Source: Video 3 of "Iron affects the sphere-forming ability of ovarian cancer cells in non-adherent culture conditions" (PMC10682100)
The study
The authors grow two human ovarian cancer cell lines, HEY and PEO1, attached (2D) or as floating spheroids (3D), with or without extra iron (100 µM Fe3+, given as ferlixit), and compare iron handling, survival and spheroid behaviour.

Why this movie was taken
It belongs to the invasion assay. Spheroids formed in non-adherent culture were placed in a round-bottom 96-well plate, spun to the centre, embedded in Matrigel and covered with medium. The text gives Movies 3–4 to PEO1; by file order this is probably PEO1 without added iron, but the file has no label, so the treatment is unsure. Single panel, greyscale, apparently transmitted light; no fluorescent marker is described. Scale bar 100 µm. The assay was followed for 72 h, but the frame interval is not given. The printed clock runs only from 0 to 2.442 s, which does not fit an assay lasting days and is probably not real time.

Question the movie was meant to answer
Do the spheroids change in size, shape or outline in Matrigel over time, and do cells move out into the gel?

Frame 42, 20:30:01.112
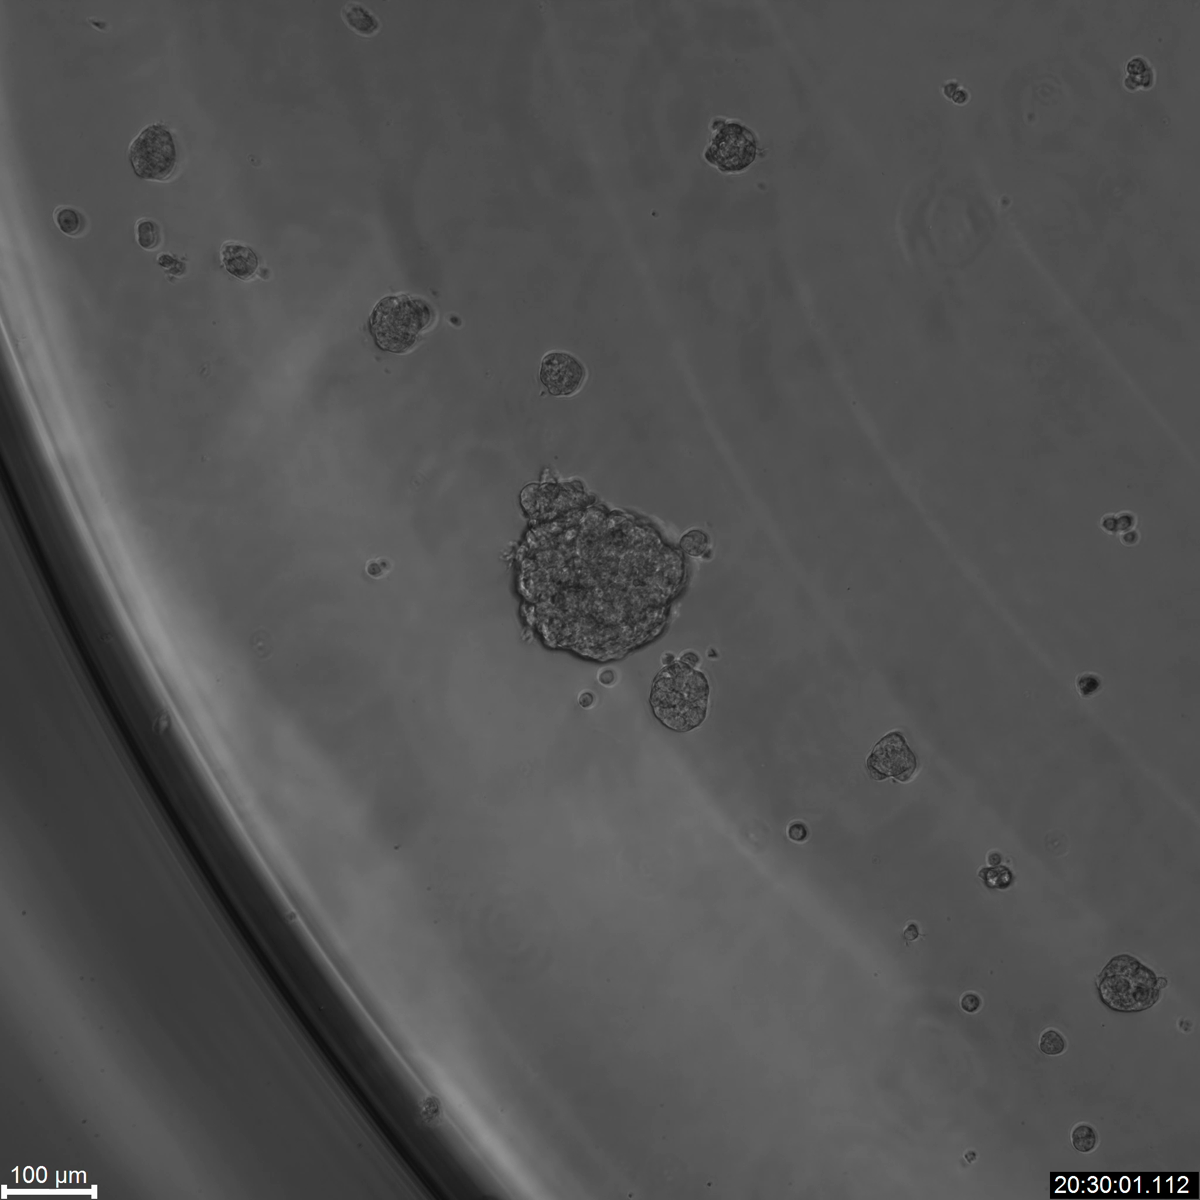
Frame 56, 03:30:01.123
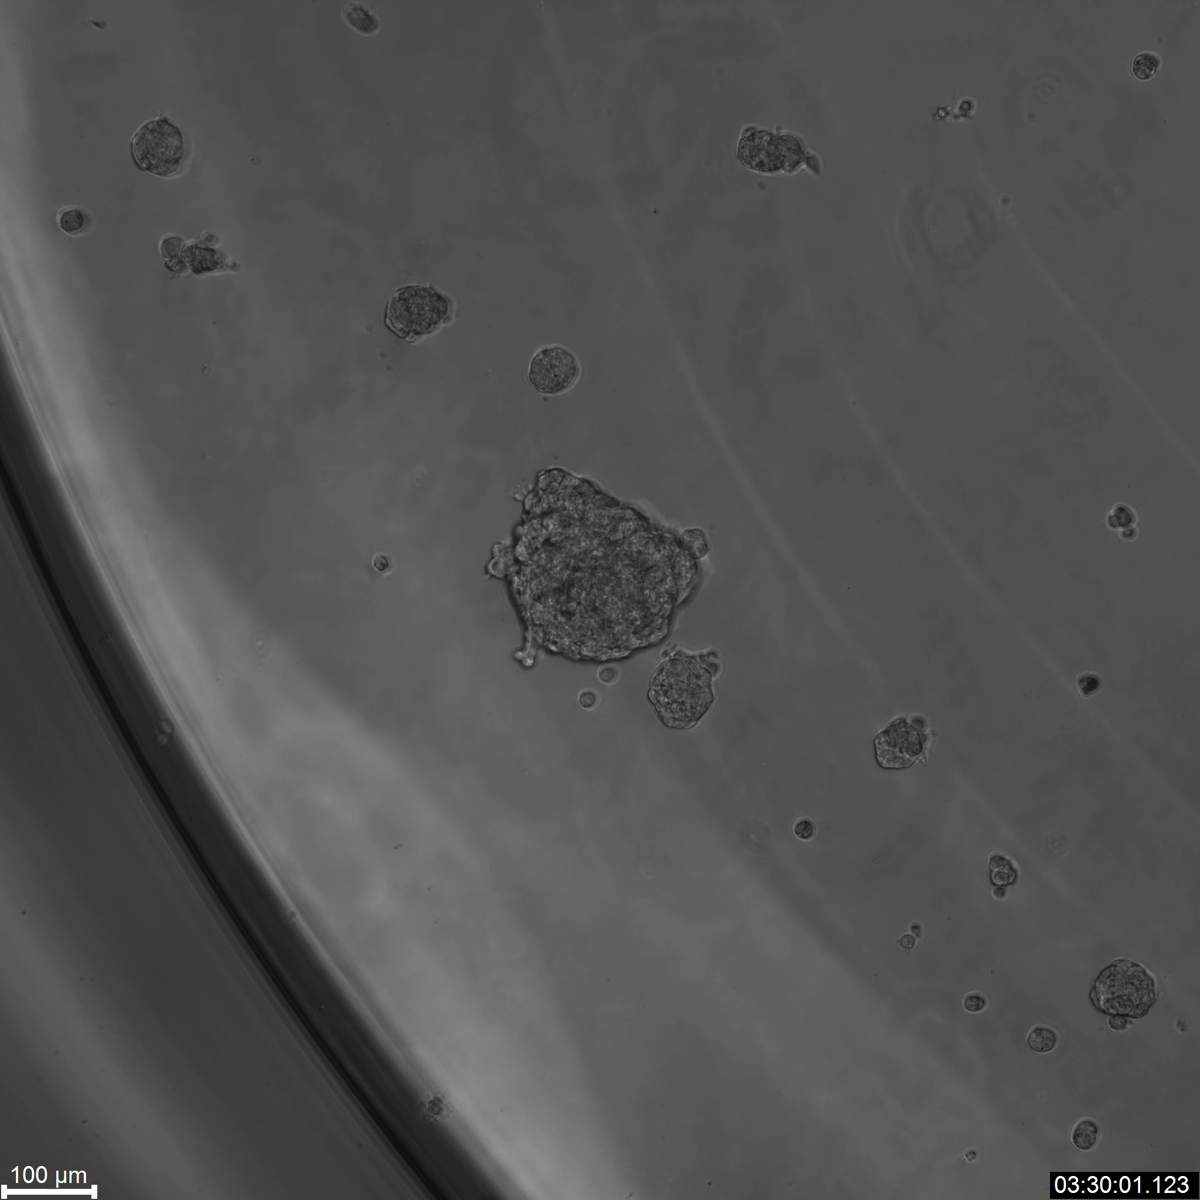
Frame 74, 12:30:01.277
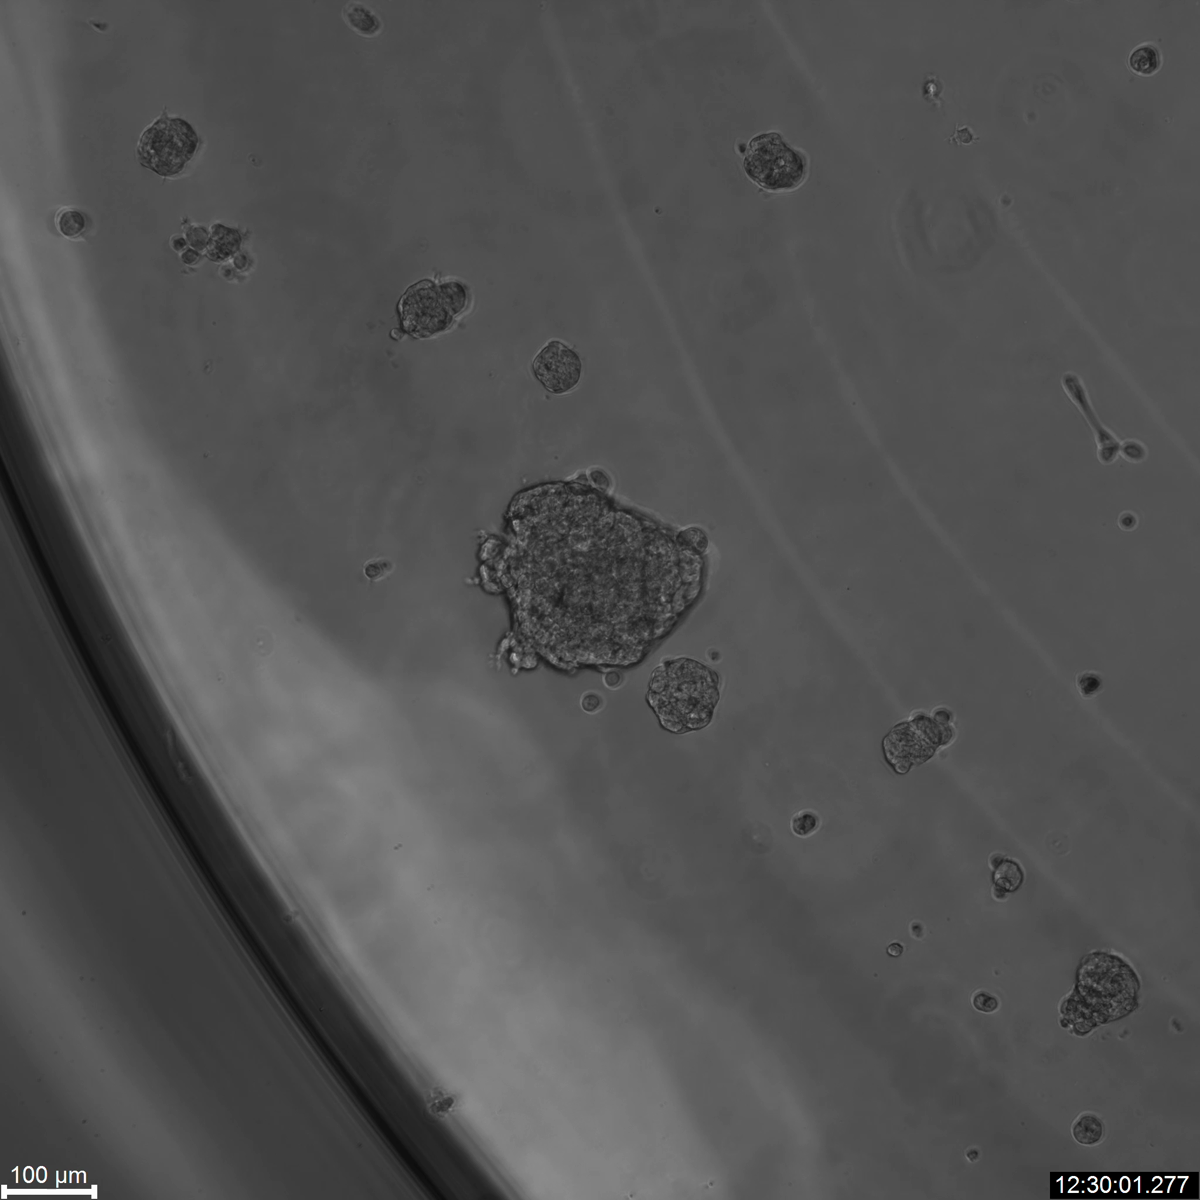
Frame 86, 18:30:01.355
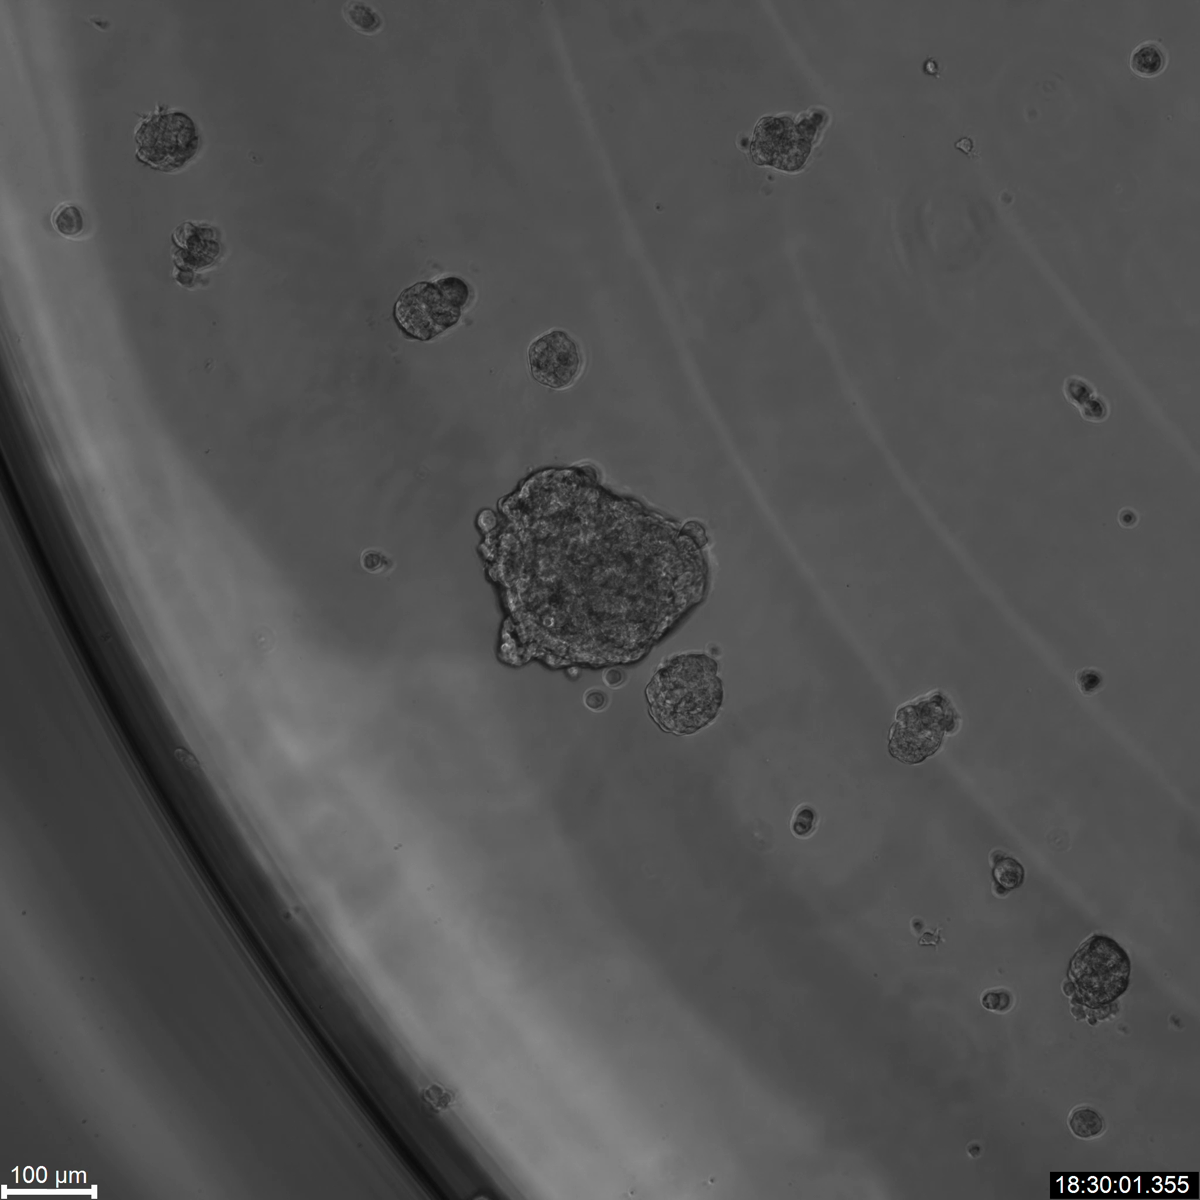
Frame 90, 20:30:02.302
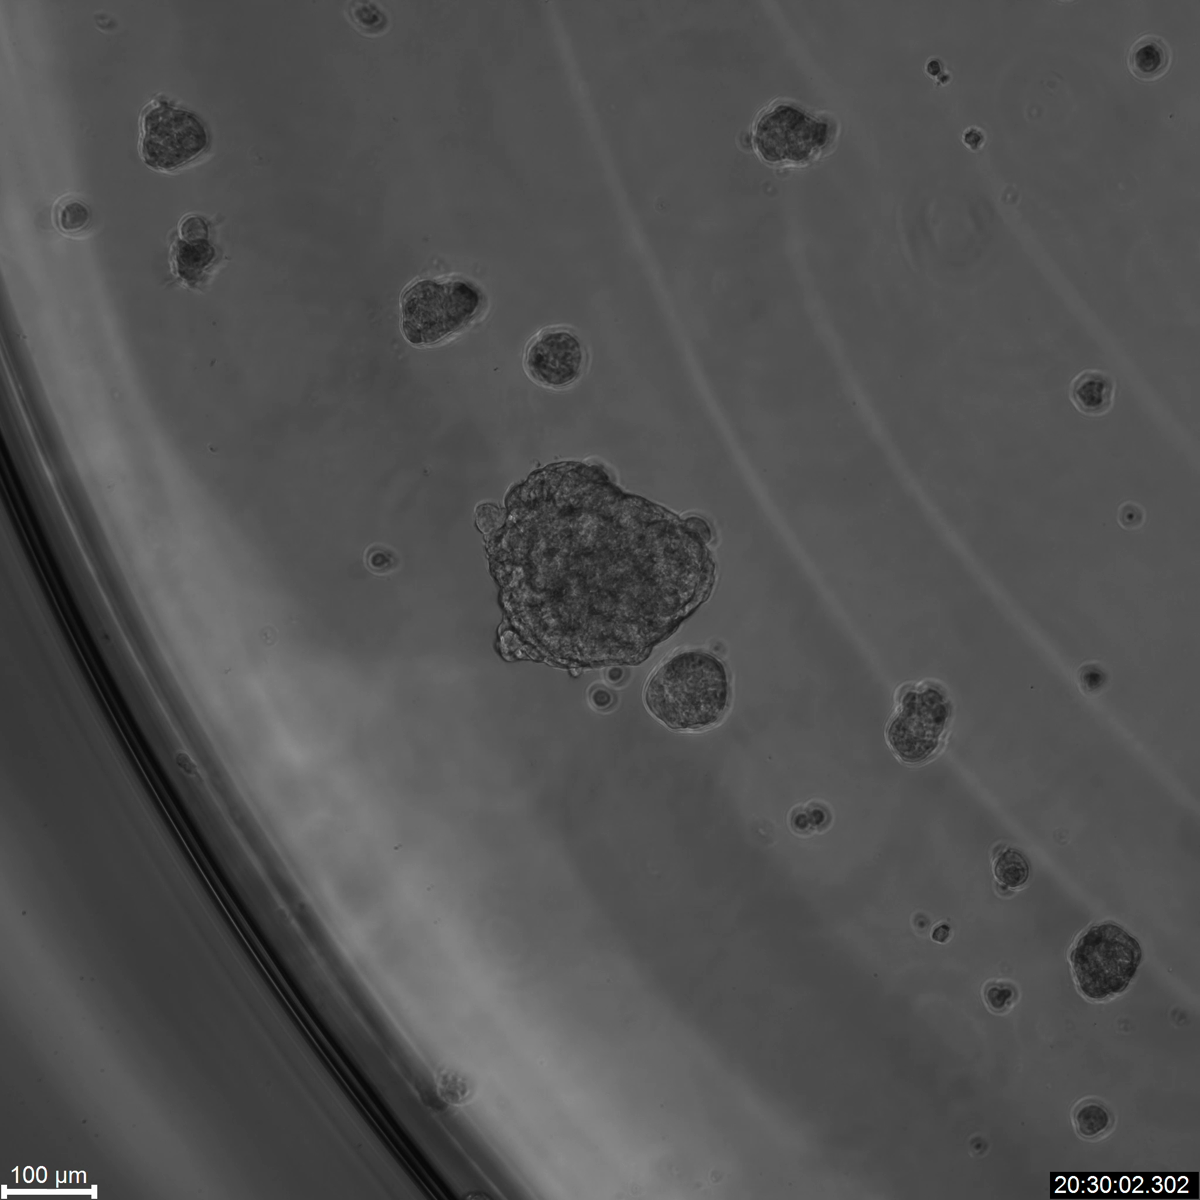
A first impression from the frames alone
The expanding spheroid overruns its neighbours instead of pushing them outward. Seen: the remaining loose cell below the spheroid shifts only about 20 µm, mostly sideways, before the rim covers it around 59–62 h. The parked emigrant is not displaced outward although the facing edge comes roughly 70 µm closer. Known: a body growing inside a continuous elastic gel should push nearby embedded objects outward, most strongly at its edge. Inference: the spheroid may be spreading over or under the neighbours, along the gel-plastic interface or a soft layer, or it may be removing gel ahead of it. The neighbours serve as natural displacement markers and suggest that 'enlargement' is not simply bulk growth in the gel.

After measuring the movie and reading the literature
Growing spheroid covers neighbours without pushing them
A growing ovarian cancer spheroid in gel comes to cover nearby cells without clearly pushing them outward, probably because its edge and those cells lie at different heights and overlap in a flat image, although the movie has no depth series to prove it.

What cannot be decided comes first. The movie has one focal plane and no beads, so whether the spheroid passes over its neighbours, absorbs them or only overlaps them in projection is not settled.

Spheroids here are covered with Matrigel in a round-bottom, low-attachment well and spun down. What is seen is that near neighbours mostly are not pushed outward. Compared with a sphere swelling in incompressible gel with every object at its equator, 11 of 12 measured objects within 290 µm moved outward less than predicted: 4 of 5 in this movie and 7 of 7 in Video4. The last loose cell moved 6.8 µm inward instead of 23 µm outward before the rim crossed it at frames 118-126. One cluster above the spheroid contradicts the rule, moving 15.4 µm outward against 12.4 predicted. Single displacements are close to the 11-12 µm scatter of other objects, and the field as a whole does not correlate with the prediction. The emigrant should have moved only about 10 µm, so its failure to be shoved by a rim advancing about 65 µm is weak evidence.

Height is the most likely reason, at about 60%. In three brief focus excursions, the loose cell and emigrant changed edge darkness together, and the left rim changed the opposite way, in 3 of 3. The lower arc that covers the loose cell did so in 2 of 3, and the upper-right rim in 1 of 3. Interior texture went with the neighbours, against the reading. The loose cell's halo persists beyond the crossing rim. Together these favour a different plane for parts of the rim, without proving it where it matters most. That the neighbours lie below is inferred from the spin-down. Video4 offers no focus excursion to repeat the test.

The first reader's interpretation is partly supported: neighbours do not behave as equator-depth markers of a pushed gel. Spreading in a soft layer, contractile pull (most near objects in Video4 moved inward) and gel removal are untested. Protrusions at the covered site by frame 130 leave contact or incorporation possible. The result does not show that enlargement is other than bulk growth.

The source passages and Figure 2 do not report it; the Supplementary Figure S2 image could not be displayed. The nearest work, PMC13768457, tracks landmarks moving inward in similar wells and admits the same interface ambiguity. What remains is a caution, from two PEO1 movies whose treatments are unlabelled: apparent engulfment in projected area needs a z-stack.

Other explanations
Probabilities are judgements and overlap.
1. Real spreading along the gel-plastic interface or a soft layer, or incorporation of neighbours (about 30%). For: cover without push; protrusions at frame 130; mixed depth result on the covering arc. Against: low-attachment plate (Methods); left rim out of the small cells' plane.
2. Contractile pull cancelling the push (about 20%). For: 5 of 6 automatically tracked near objects in Video4 moved inward (-7 to -76 µm), and the mean of mid-distance objects there was -6.8 against +6.6 µm. Against: the -76 µm track may be a migrant or swap; field median was -4.5 µm, so general gel creep is possible; other growing spheroids are in view.
3. Gel removal or softening ahead of the rim (about 10%). Not tested by any movie.
4. Bulk growth pushing neighbours at equator depth (about 10%). For: 1 of 12 objects meets it (+15.4 / +12.4 µm). Against: the other 11.
5. Stage drift in this movie: excluded by the plate speck; not checked in Video4.

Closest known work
All opened, passages only.
PMC13768457, nearest: landmarks around MDA-MB-231 spheroids in ULA round-bottom wells move inward; its authors cannot separate matrix invasion from migration at the matrix-substrate interface. Same well type and landmark idea; differs in contractile invasive cells and a z-stack.
PMC2645686: growing spheroids compress beads in agarose, in 3D; differs in a protease-resistant gel and known depth.
PMC6514079: moving or growing intestinal organoids collide and fuse in Matrigel.
PMC10189430: gel stress relaxation and stem-cell spheroid fusion.
PMC5338862: melanoma aggregates coalesce in Matrigel.
Left as new: only the neighbour count around PEO1 spheroids in two movies, without depth.

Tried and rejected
- All-object displacement field against prediction: no significant correlation (Spearman 0.23, p=0.36, this movie; -0.22, p=0.14, Video4), so the whole field neither shows nor excludes a push.
- Local sharpness: in the two excursions examined, spheroid-interior texture changed in the SAME direction as the neighbours, against a depth difference; the rim box was confounded by growth and the loose cell's centre darkness did not single out frame 87. Edge profiles replaced it, with the mixed result given.
- Well-edge and ring registration as drift references: altered by focus and light.
- Satellite template track: low correlation, growth bias.
- Depth test in Video4: no usable focus excursion.

